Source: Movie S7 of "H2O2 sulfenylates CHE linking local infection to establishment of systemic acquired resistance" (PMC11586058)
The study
The authors infect part of an Arabidopsis thaliana plant with bacteria and ask what signals pass from the infected tissue to uninfected tissue, using mutants, chemical measurements and live imaging of reactive oxygen species (ROS).

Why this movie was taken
It shows a leaf of the rbohD mutant, which lacks the NADPH oxidase RBOHD, an enzyme known for immune-induced ROS production outside cells. The leaf was inoculated with Pseudomonas syringae pv. maculicola ES4326 carrying the effector AvrRpt2 (OD600 = 0.01). Companion movies show wild type and another mutant, fmo1. ROS are reported by the fluorescent dye 2',7'-dichlorodihydrofluorescein diacetate. The image is in false colour; no colour key is given, but blue appears to be low signal and green to yellow higher. Single panel. The inoculated area is not marked in the frames. The printed clock runs from 0 to 1420 min over 72 frames, about 20 min apart. No scale bar is seen.

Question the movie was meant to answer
In a leaf without RBOHD, where and when does the ROS signal change after local inoculation, if at all?

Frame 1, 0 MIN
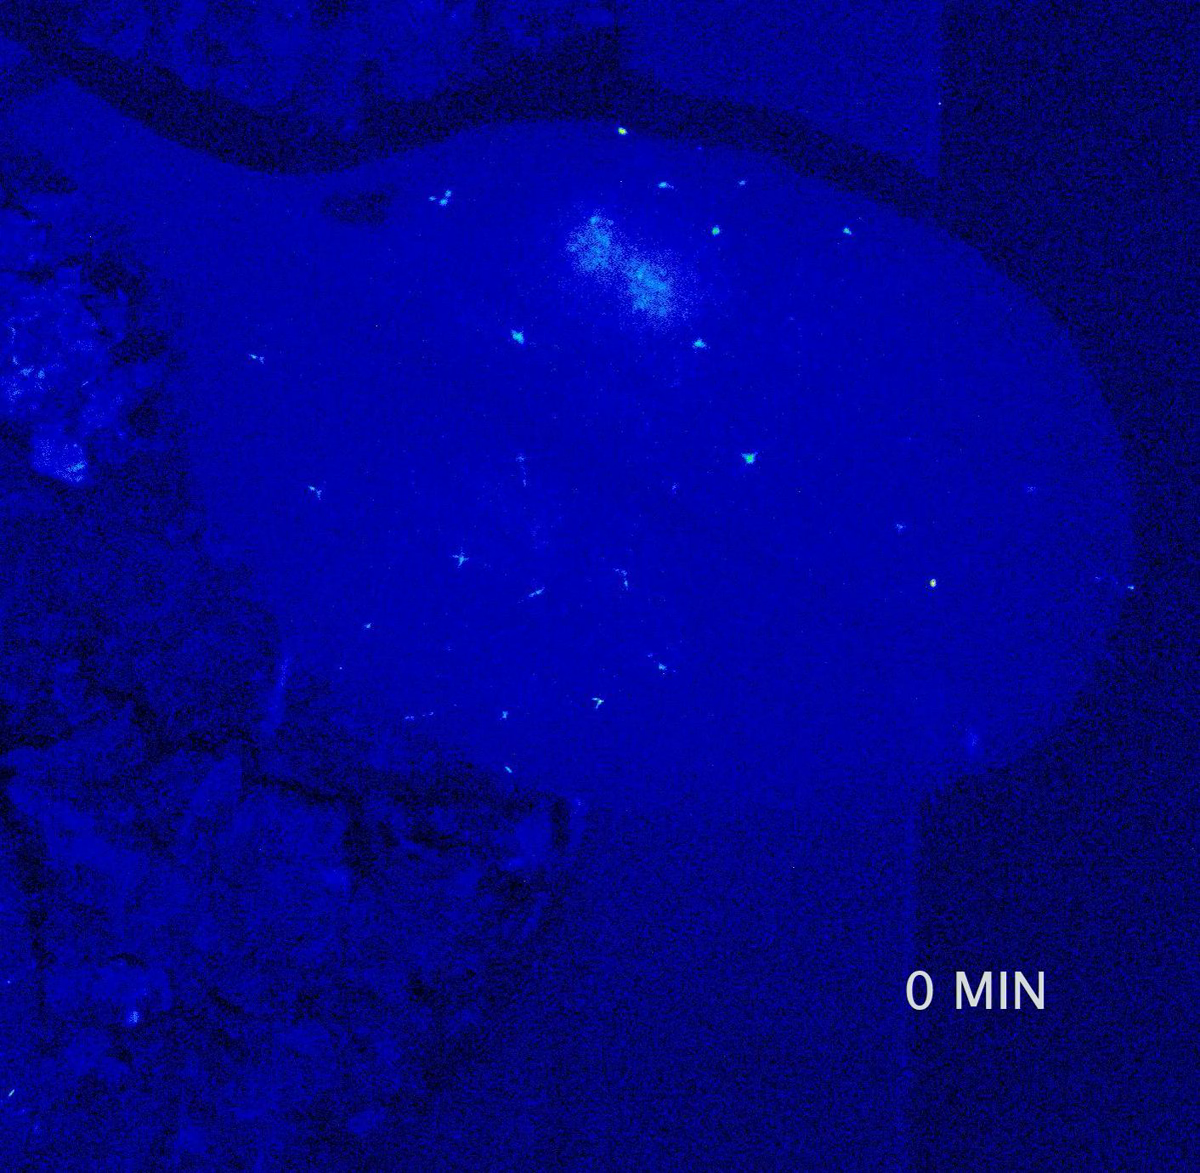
This is a single rosette leaf of the *rbohD* mutant, its blade narrowing toward the petiole, through which veins connect it to the rest of the plant. In wild-type Arabidopsis, RPS2 detects AvrRpt2 when the effector cleaves RIN4, and cells then mount a strong immune response. RBOHD in the plasma membrane normally supplies much of the accompanying burst: it makes superoxide in the cell wall space, which becomes hydrogen peroxide that can enter cells and act on neighbours. Without it, RBOHF, wall peroxidases, chloroplasts and peroxisomes could still produce ROS. The movie asks whether those sources raise a signal, and whether it stays local or spreads. The dye is trapped in cells and fluoresces once oxidised, so it reports general oxidation, not one species or source.

At the first time point most of the blade is uniformly quiet, with no signal tracing the veins. The exception is a diffuse, two-lobed patch near one margin, where cells already appear more oxidised. This is probably the inoculation site, showing either early ROS or injury and dye uptake from infiltration; one frame cannot separate these. The scattered bright points, several of them branched, are probably trichomes, whose stained or autofluorescent walls need not indicate immune ROS.

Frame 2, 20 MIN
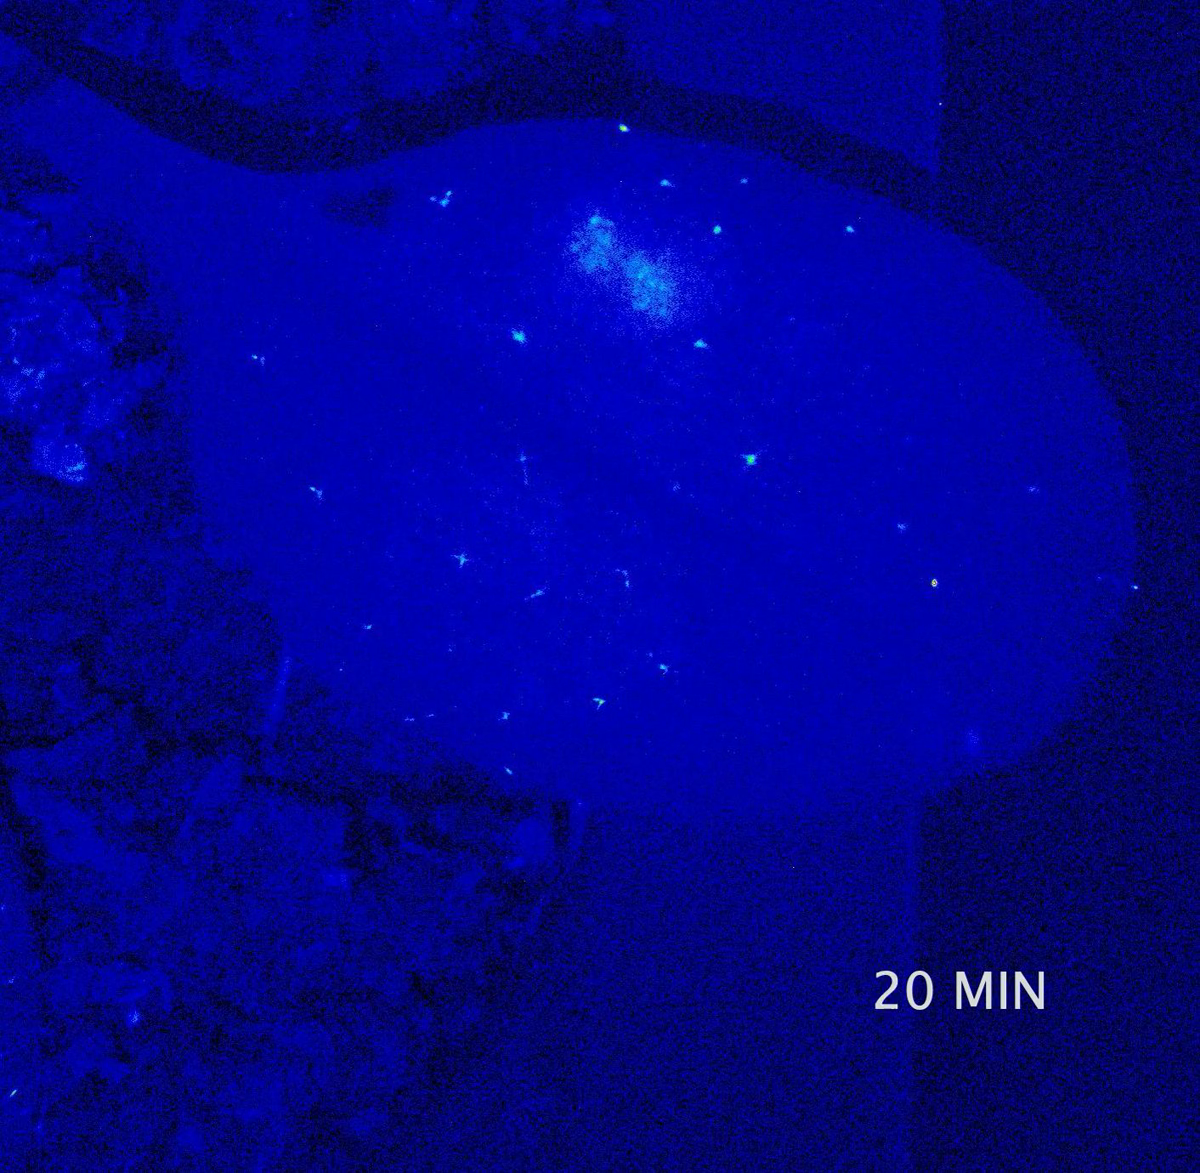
The *rbohD* leaf has not launched a clear new oxidative response. The cells in the two-lobed patch stay oxidised within the same outline and are slightly brighter, and no front of signal moves out from them or along the veins. Part of that small gain is not local: the whole blade, including the tip and the half away from the patch, brightens faintly and evenly in this one interval. A leaf-wide step fits dye still being taken up and activated, or slow background oxidation, better than an immune response to local bacteria.

The quiet is not yet evidence that RBOHD is needed. In other work, bacteria must first build a secretion system and deliver AvrRpt2, and the strong ROS phase that follows recognition usually comes hours after inoculation. The time between inoculation and clock zero is also not given. A patch that neither spreads nor fades fits injury or dye uptake from infiltration somewhat better than a growing immune burst, but sustained low local ROS remains possible.

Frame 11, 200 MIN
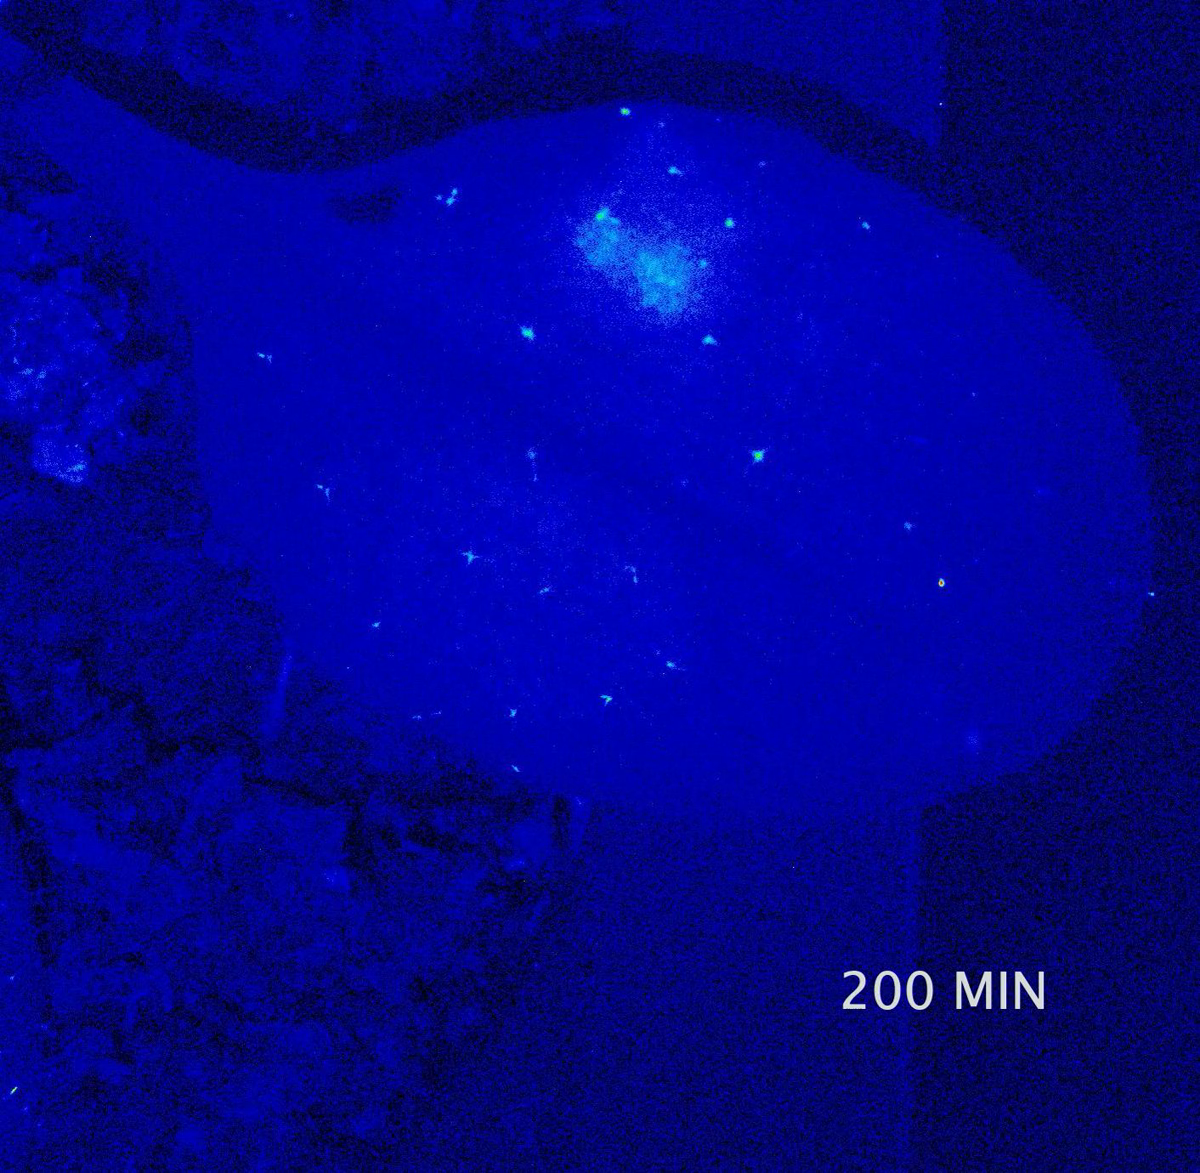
The *rbohD* cells in the two-lobed patch are slowly becoming more oxidised, so some ROS source other than RBOHD is probably active there. Their dye signal rises gradually over the three hours in both lobes, and a faint halo extends toward the nearby leaf margin, clearest from about 120 min. This weakens my earlier reading of a static injury mark, though continuing damage or dye uptake could still contribute. RBOHF, wall peroxidases or stressed chloroplasts are candidates, and the dye cannot tell them apart. Because oxidised dye accumulates, even a steady low output would give this slow rise, without any burst.

A few cells may be ahead of the rest. One small spot appears at the tip-side edge of the patch by about 100 min and grows clearer, and a spot already present on the petiole-side lobe strengthens.

The response stays local: no front crosses the blade, and neither the midrib nor the petiole lights up. The haze in mid-blade remains too weak to call a systemic response. The blade margin and trichomes shift slightly outward, probably through leaf movement or growth, so the patch's small displacement is not signal spreading.

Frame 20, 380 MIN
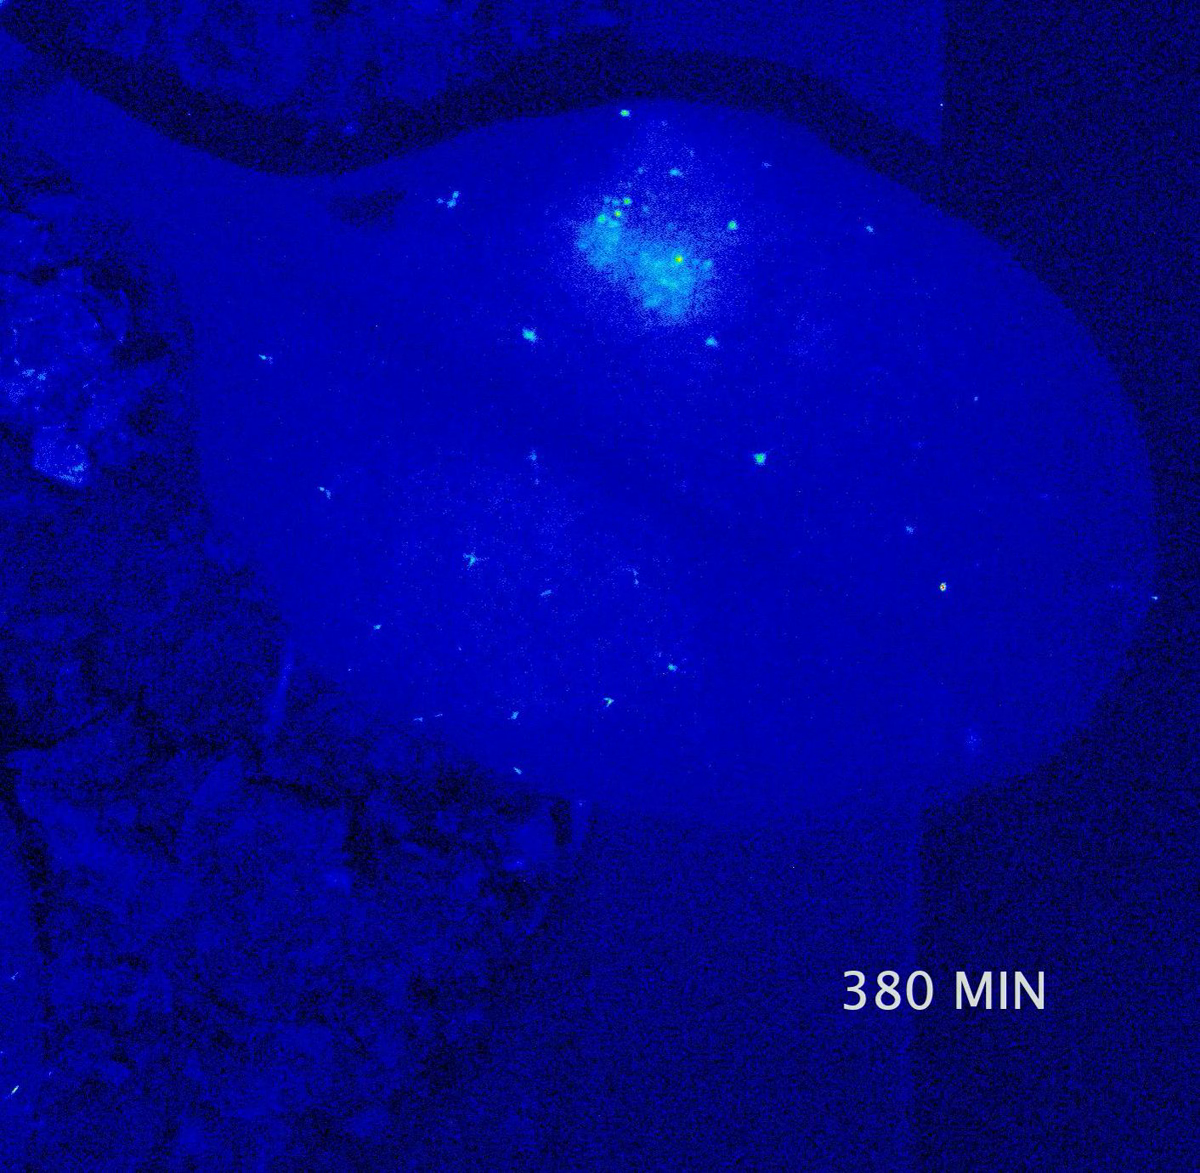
A few small spots in the inoculated-looking patch of *rbohD* tissue, probably single cells or small cell groups, have become much more oxidised than their neighbours. Several sharp points build up beside the lobe nearer the petiole, clear by about 280 min, and another appears within the second lobe by about 360 min. Around them the patch brightens only slightly, and its halo toward the margin strengthens a little.

This uneven pattern is what I would expect if cells receive AvrRpt2 at different times, since a dilute inoculum reaches cells patchily. The spots could be cells entering hypersensitive death, with ROS from RBOHF, peroxidases or failing chloroplasts. Damaged cells taking up more dye, or autofluorescent phenolics, could look the same, and the movie does not show death directly.

The rise remains local: mid-blade haze is nearly unchanged, and no signal runs along the midrib or into the petiole. Losing RBOHD therefore has not abolished local oxidation, but wild type is needed to judge how much is missing.

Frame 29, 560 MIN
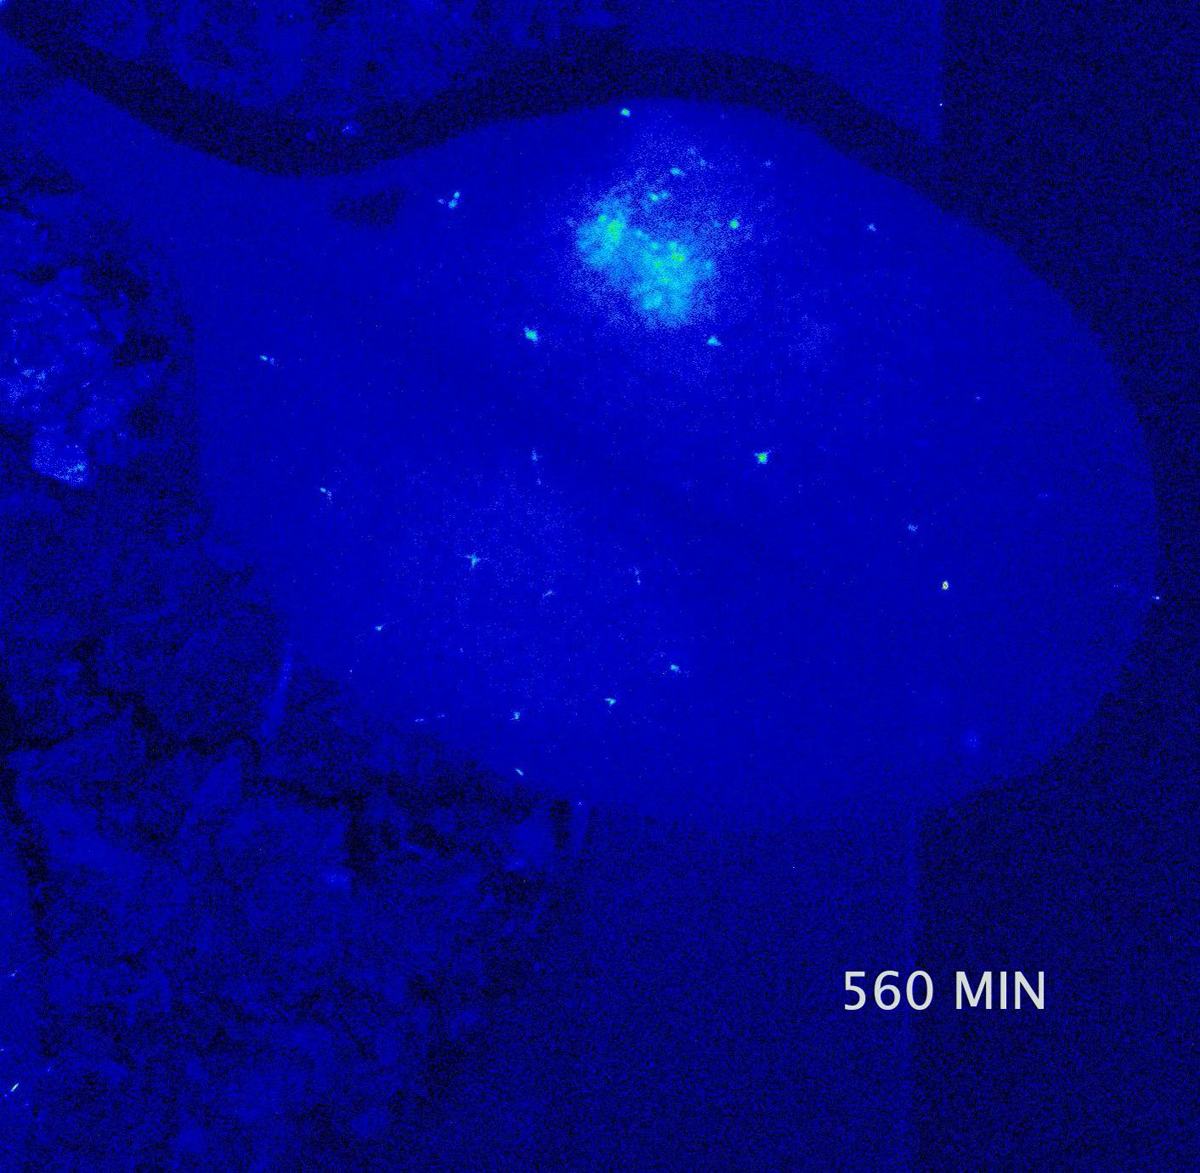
The *rbohD* cells within the patch are becoming oxidised as a group, rather than only in isolated spots. The signal strengthens gradually across both lobes, slightly more in the one nearer the petiole, and the halo toward the margin becomes a little denser. Continuing ROS production from sources other than RBOHD fits this slow rise. Bacteria multiplying and delivering AvrRpt2 to more cells could be driving it, though the movie shows neither.

The sharp points behave as short episodes. Those beside the petiole-side lobe lose most of their signal between about 380 and 440 min. The strong point in the second lobe holds from about 400 to 500 min and then falls by 560 min, while a few new points light up between the lobes. Cells that die and lose membrane integrity would leak oxidised dye, so the fading is compatible with hypersensitive death. Photobleaching is unlikely, because neighbouring trichomes keep their signal. It also makes stable wall-bound phenolics a weaker explanation for those points, and shows that dye signal need not simply accumulate, as I assumed earlier.

Beyond the patch and its halo, mid-blade, midrib and petiole show no clear new oxidation.

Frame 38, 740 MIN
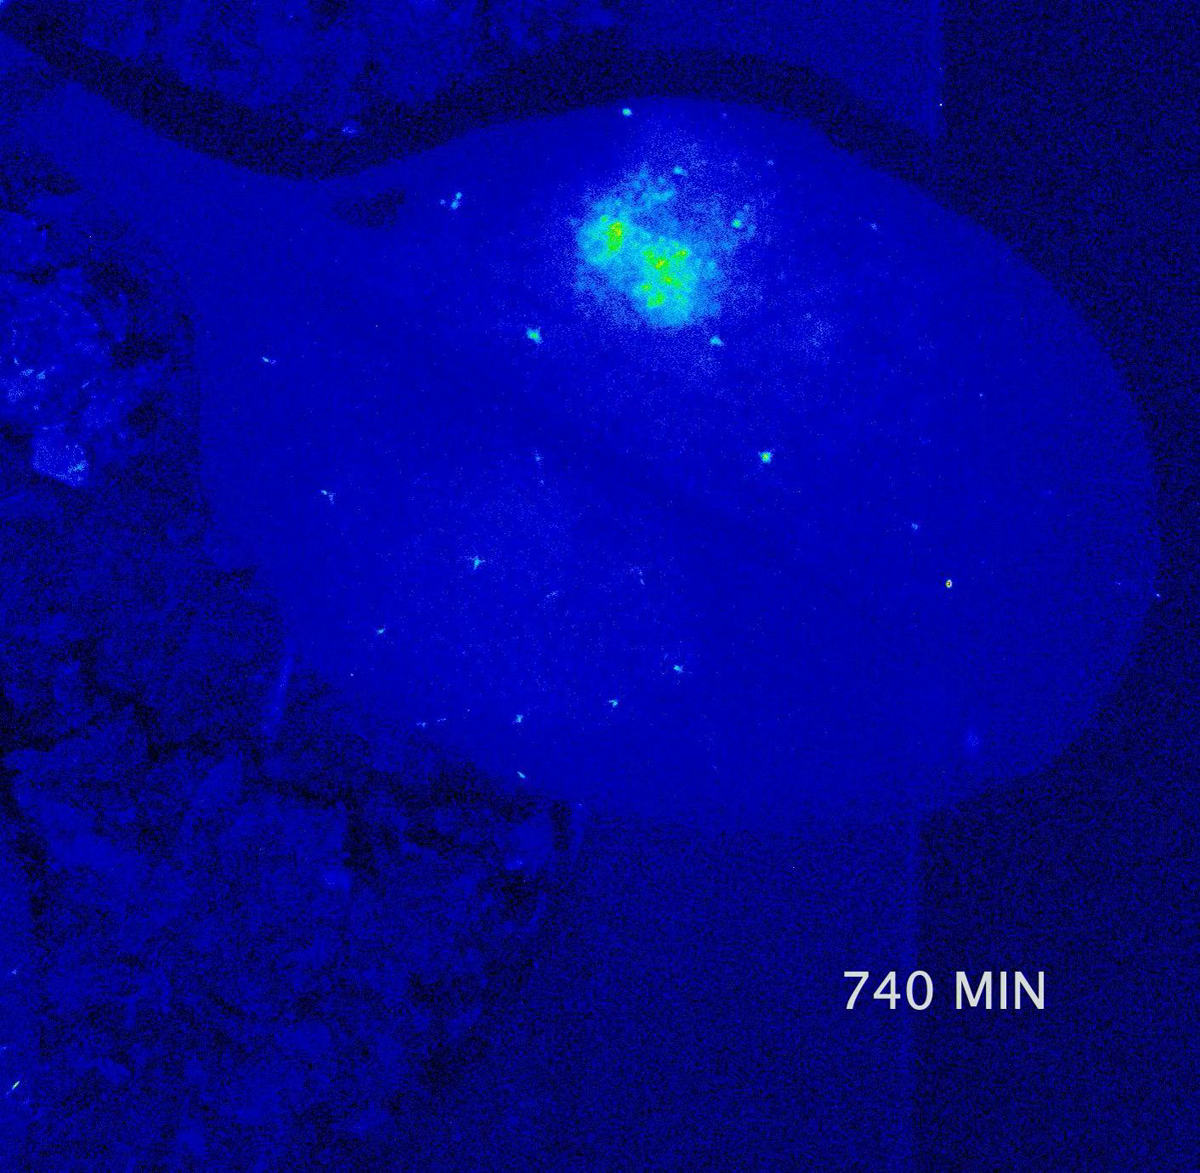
The *rbohD* cells within the patch are now oxidising faster, so ROS production there is probably intensifying without RBOHD. The dye signal is already rising in both lobes before 620 min, then steepens through 740 min. Both lobes gain about equally on average, but strongly oxidised tissue spreads most in the lobe farther from the petiole, as its separate bright spots join into a larger cluster. The halo toward the margin thickens. Trichomes and mid-blade do not brighten in parallel, which argues against general dye oxidation.

Bacterial growth at a low inoculum could bring more neighbouring cells to AvrRpt2 recognition, with RBOHF, peroxidases or failing chloroplasts supplying ROS. Spreading cell damage or disease stress would look similar.

The patch fills in far more than it expands, and neither midrib nor petiole lights up. In other work on wounding and extracellular ATP, the ROS wave that crosses to other leaves depends on RBOHD (PMC9237702), so a strong local rise without a travelling front fits its loss. Only the wild-type movie can show whether a front is missing.

